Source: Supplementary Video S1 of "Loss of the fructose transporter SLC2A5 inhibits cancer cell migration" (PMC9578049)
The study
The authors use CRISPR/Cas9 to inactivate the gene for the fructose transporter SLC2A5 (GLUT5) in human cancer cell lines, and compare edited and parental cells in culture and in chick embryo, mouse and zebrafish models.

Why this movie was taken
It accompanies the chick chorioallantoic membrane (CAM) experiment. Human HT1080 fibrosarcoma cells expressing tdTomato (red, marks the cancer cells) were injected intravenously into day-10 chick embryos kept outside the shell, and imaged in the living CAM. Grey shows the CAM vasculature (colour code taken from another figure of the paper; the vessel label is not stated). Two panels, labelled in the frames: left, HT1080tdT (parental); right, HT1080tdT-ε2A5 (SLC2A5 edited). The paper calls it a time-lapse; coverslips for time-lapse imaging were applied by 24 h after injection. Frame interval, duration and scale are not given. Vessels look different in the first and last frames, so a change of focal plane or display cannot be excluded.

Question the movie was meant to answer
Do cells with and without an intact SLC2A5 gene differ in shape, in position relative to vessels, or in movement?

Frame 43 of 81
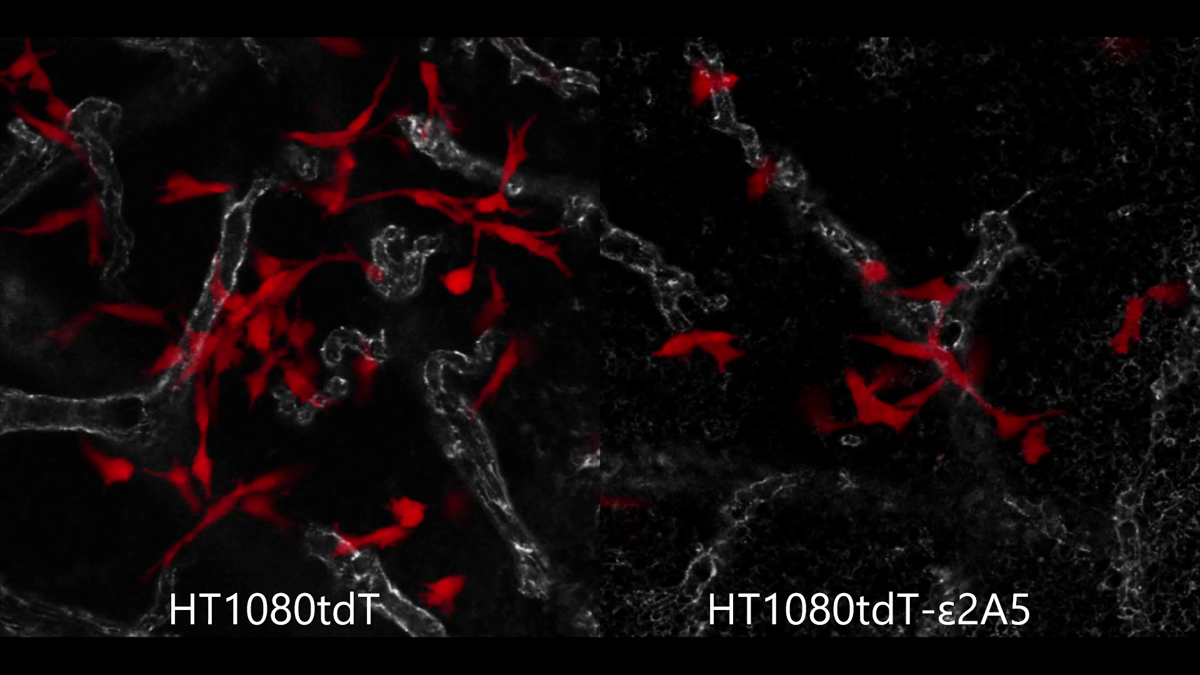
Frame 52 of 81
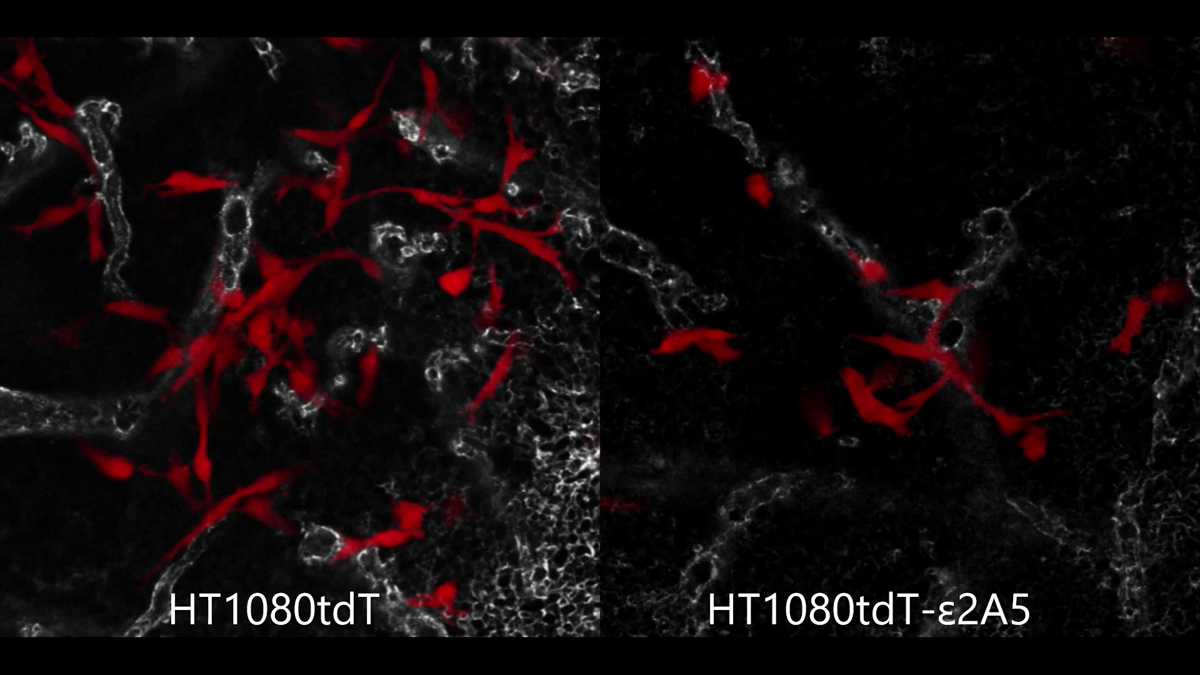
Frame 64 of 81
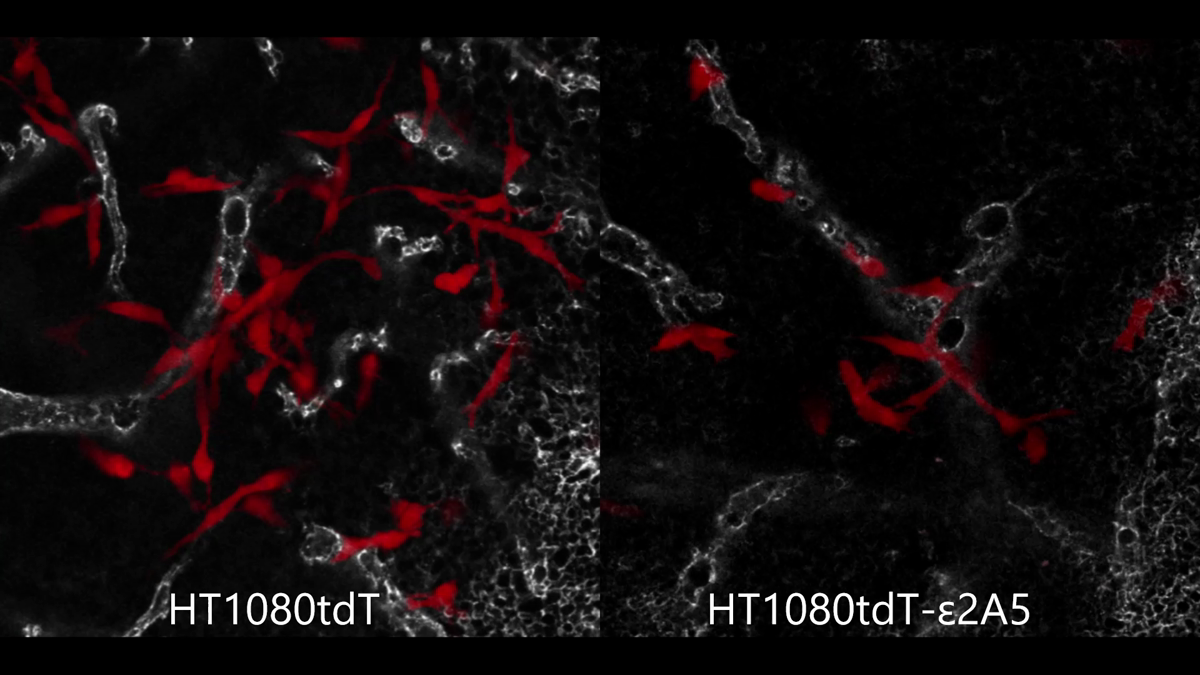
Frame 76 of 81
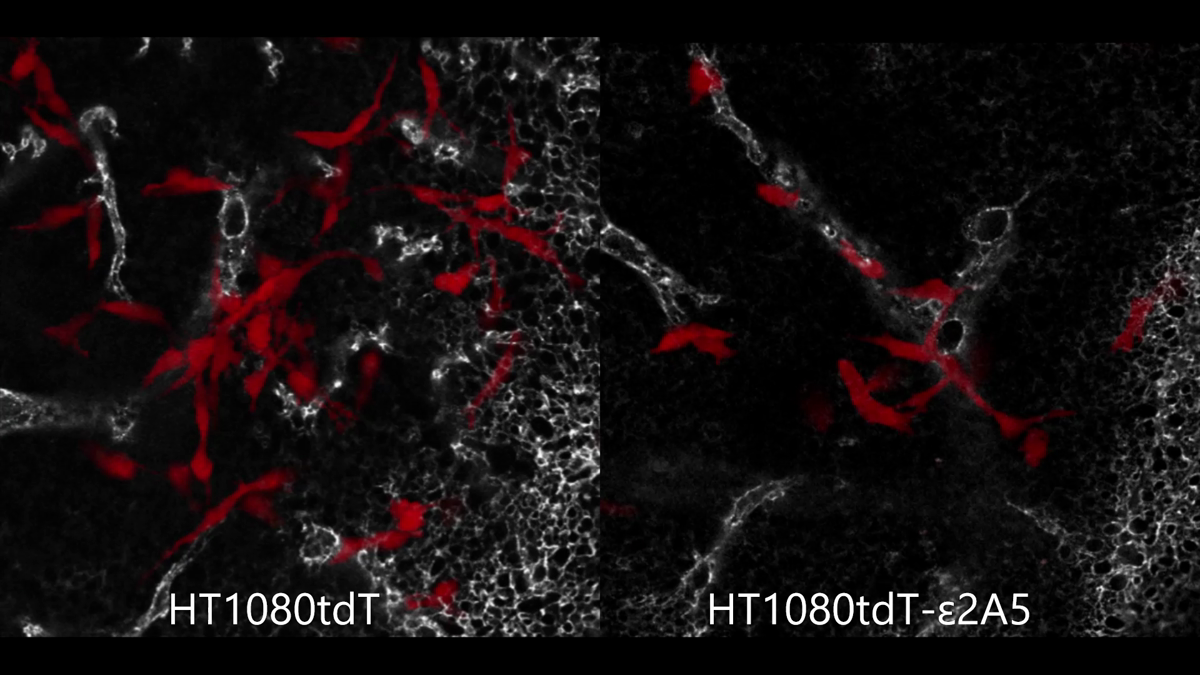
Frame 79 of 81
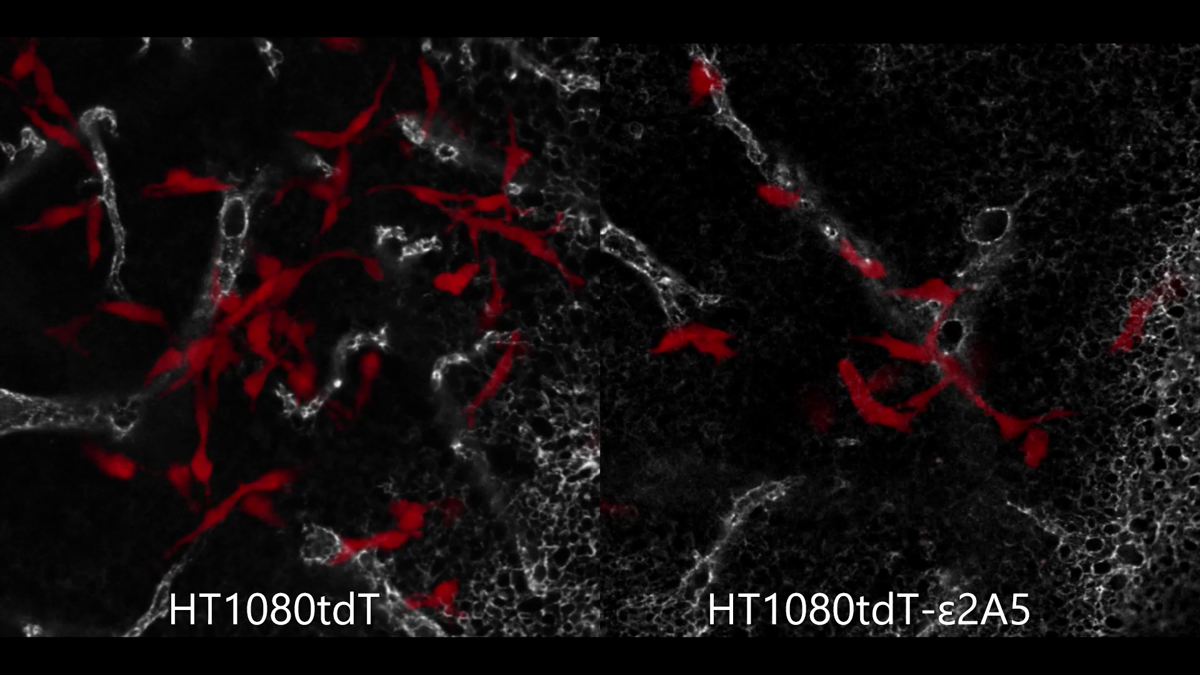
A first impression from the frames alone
Small vessels thin in both genotypes' fields at about the same stage, before or as the cells fall still. Seen: the parental side vessel falls to about half its early width, straightens and brightens, and the edited forked vessel also narrows, though plexus focus changes differently in the two fields. Narrowing begins around 49-56 and cell stillness around 60. Inference: a shared cause independent of SLC2A5, such as coverslip pressure, cooling, light dose or falling circulation, may reduce perfusion and then cell activity. The panels may not share a real clock, so the order is tentative.

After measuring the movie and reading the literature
One vessel shrinks as nearby cancer cells still
In one filmed chick membrane, a small vessel beside unedited cancer cells appears to shrink to half its width as those cells nearly stop moving, while in a second membrane two vessels beside gene-edited cells shrink earlier and more slowly and those cells keep moving almost to the end; the cause was not tested.

What cannot be tested comes first. There is no z-stack, flow or heart record, frame interval or second field, so neither true calibre nor the cause of any narrowing can be settled here.

Small vessels are held open by blood pressure, so their width is a rough gauge of perfusion. The first reader saw small vessels thin in both fields at about the same stage, before or as the cells fell still. I measured seven vessels or arms, picked by eye. Three narrow clearly, one does not, and three cannot be scored because of focus. That is one of two scoreable vessels in the parental field and two of two in the edited field.

The movie has 27 real time points. The parental upper-left vessel holds its width to frame 49, steps down at frame 52 and ends at half width. Focus drifts, and this vessel's width steps do correlate with focus steps, so a cut nearer the vessel's top is a live rival. Against that, large focus jumps at frames 16 and 43 do not narrow it, and at similar plexus signal it measures 19-22 px early and 10.5-11 px late. By eye, touching cells keep their outlines while both walls move in. I put real narrowing at about 75%.

In the edited field a thin arm narrows by 41% and a left-edge vessel by 29%, the latter unevenly and with a dark lumen. Both begin well before frame 49, so 'the same stage' is not supported.

Parental cell movement falls from 0.057-0.059 per time point to 0.028 in the window of the vessel's narrowing, and to about zero at the end. Edited movement stays at 0.040-0.063 until about tp23 and falls only in the last window, a drop that the single late focus-matched pair does not show. Narrowing and stilling thus coincide in the parental field; their order is unresolved, and the edited field shows no tight link.

A declining preparation is the leading idea, at about 45% given real narrowing, but the unchanged parental oblique vessel speaks against a uniform cause. Local pruning, where lumen collapse is known in zebrafish (PMC4401649), and constriction by cancer cells (PMC4102477) remain untested.

The two source figures of this experiment, and the passages read, do not mention vessel calibre or stilling. Fig 6F plots protrusion life in frames; a still late phase could lengthen it, but whether that phase was included is unknown. This is mainly a caution about one preparation.

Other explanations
A. Focus or tissue-depth drift cutting vessels nearer their caps, with no real narrowing (about 25% parental, 35% edited). For: deep veins fade (parental signal 36 to 6), wide edited arms blur, width steps correlate with focus steps in both parental segments, and the parental lumen fills late. Against: the tp5 and tp14 jumps and the similar-focus comparisons above. Not excluded without a z-stack.

The next two are probabilities given real narrowing; the remaining 20% or so is left open.
B. Local pruning or regression of some side branches (about 25%). For: only some vessels narrow, and lumen collapse precedes regression in zebrafish. Against: no branch is seen to detach, and parental cells still in the same window. Untested.
C. Constriction by touching cancer cells (about 10%). For: red cells lie against the parental vessel and across the top of the edited thin arm. Against: both measured parental segments narrow, the cells are becoming still, and no red cell lies on the measured part of the edited left-edge vessel, though one lies near its tip. Untested.

D. Display or threshold effect (under 5%). Against: the three narrowing vessels narrow at thresholds 0.3-0.6.
E. Stilling produced by fading red signal. Red falls about 28% in the parental panel from tp3-4 to the end. Against: the outline threshold is relative to each frame, and edited cells also fade yet keep changing.

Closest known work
Nearest, opened: PMC4401649, zebrafish vessel pruning. Same: small branches narrow and the lumen collapses, with flow falling before branches disassemble. Differs: developmental, no cancer cells, branches detach. Left as new: only the coincidence, in one chick field, of one vessel's narrowing with cancer cells falling still.

PMC6002534, opened in passages: same preparation, out-of-shell chick embryo, coverslip at 24 h, 7 or more hours of cell tracking, drift correction. The passages read do not mention vessel narrowing or stilling.

PMC4102477, opened in passages: glioma cells alter pericyte contraction; constricted vessels. Differs: local constriction, brain.

PMC7947306, opened in passages: review, vessels remodel, including by regression, with flow changes.

PMC6423744, abstract opening only: lymphocyte motility depends on oxygen in tumours; different cells.

PMC6551637, PMC6303259, PMC8669669: search hits, not opened.

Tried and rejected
Raw frame-to-frame red change as stillness: rejected, spikes follow focus jumps. Focus-matched pairs: agree on the parental drop but rest on 1-2 pairs per late bin and do not show the late edited drop. 'All vessels narrow': rejected, 1 of 2 scoreable parental vessels does not. 'Same stage in both fields': rejected, edited narrowing starts earlier. 'Thinning precedes stillness': unresolved. Wide edited arms and parental horizontal vessel: not scored. Lumen/wall as a test of section depth: ambiguous for thin vessels, where blur also fills the lumen. Not done: blind re-measurement, the coiled parental vessels, and the lower vessels of both fields.

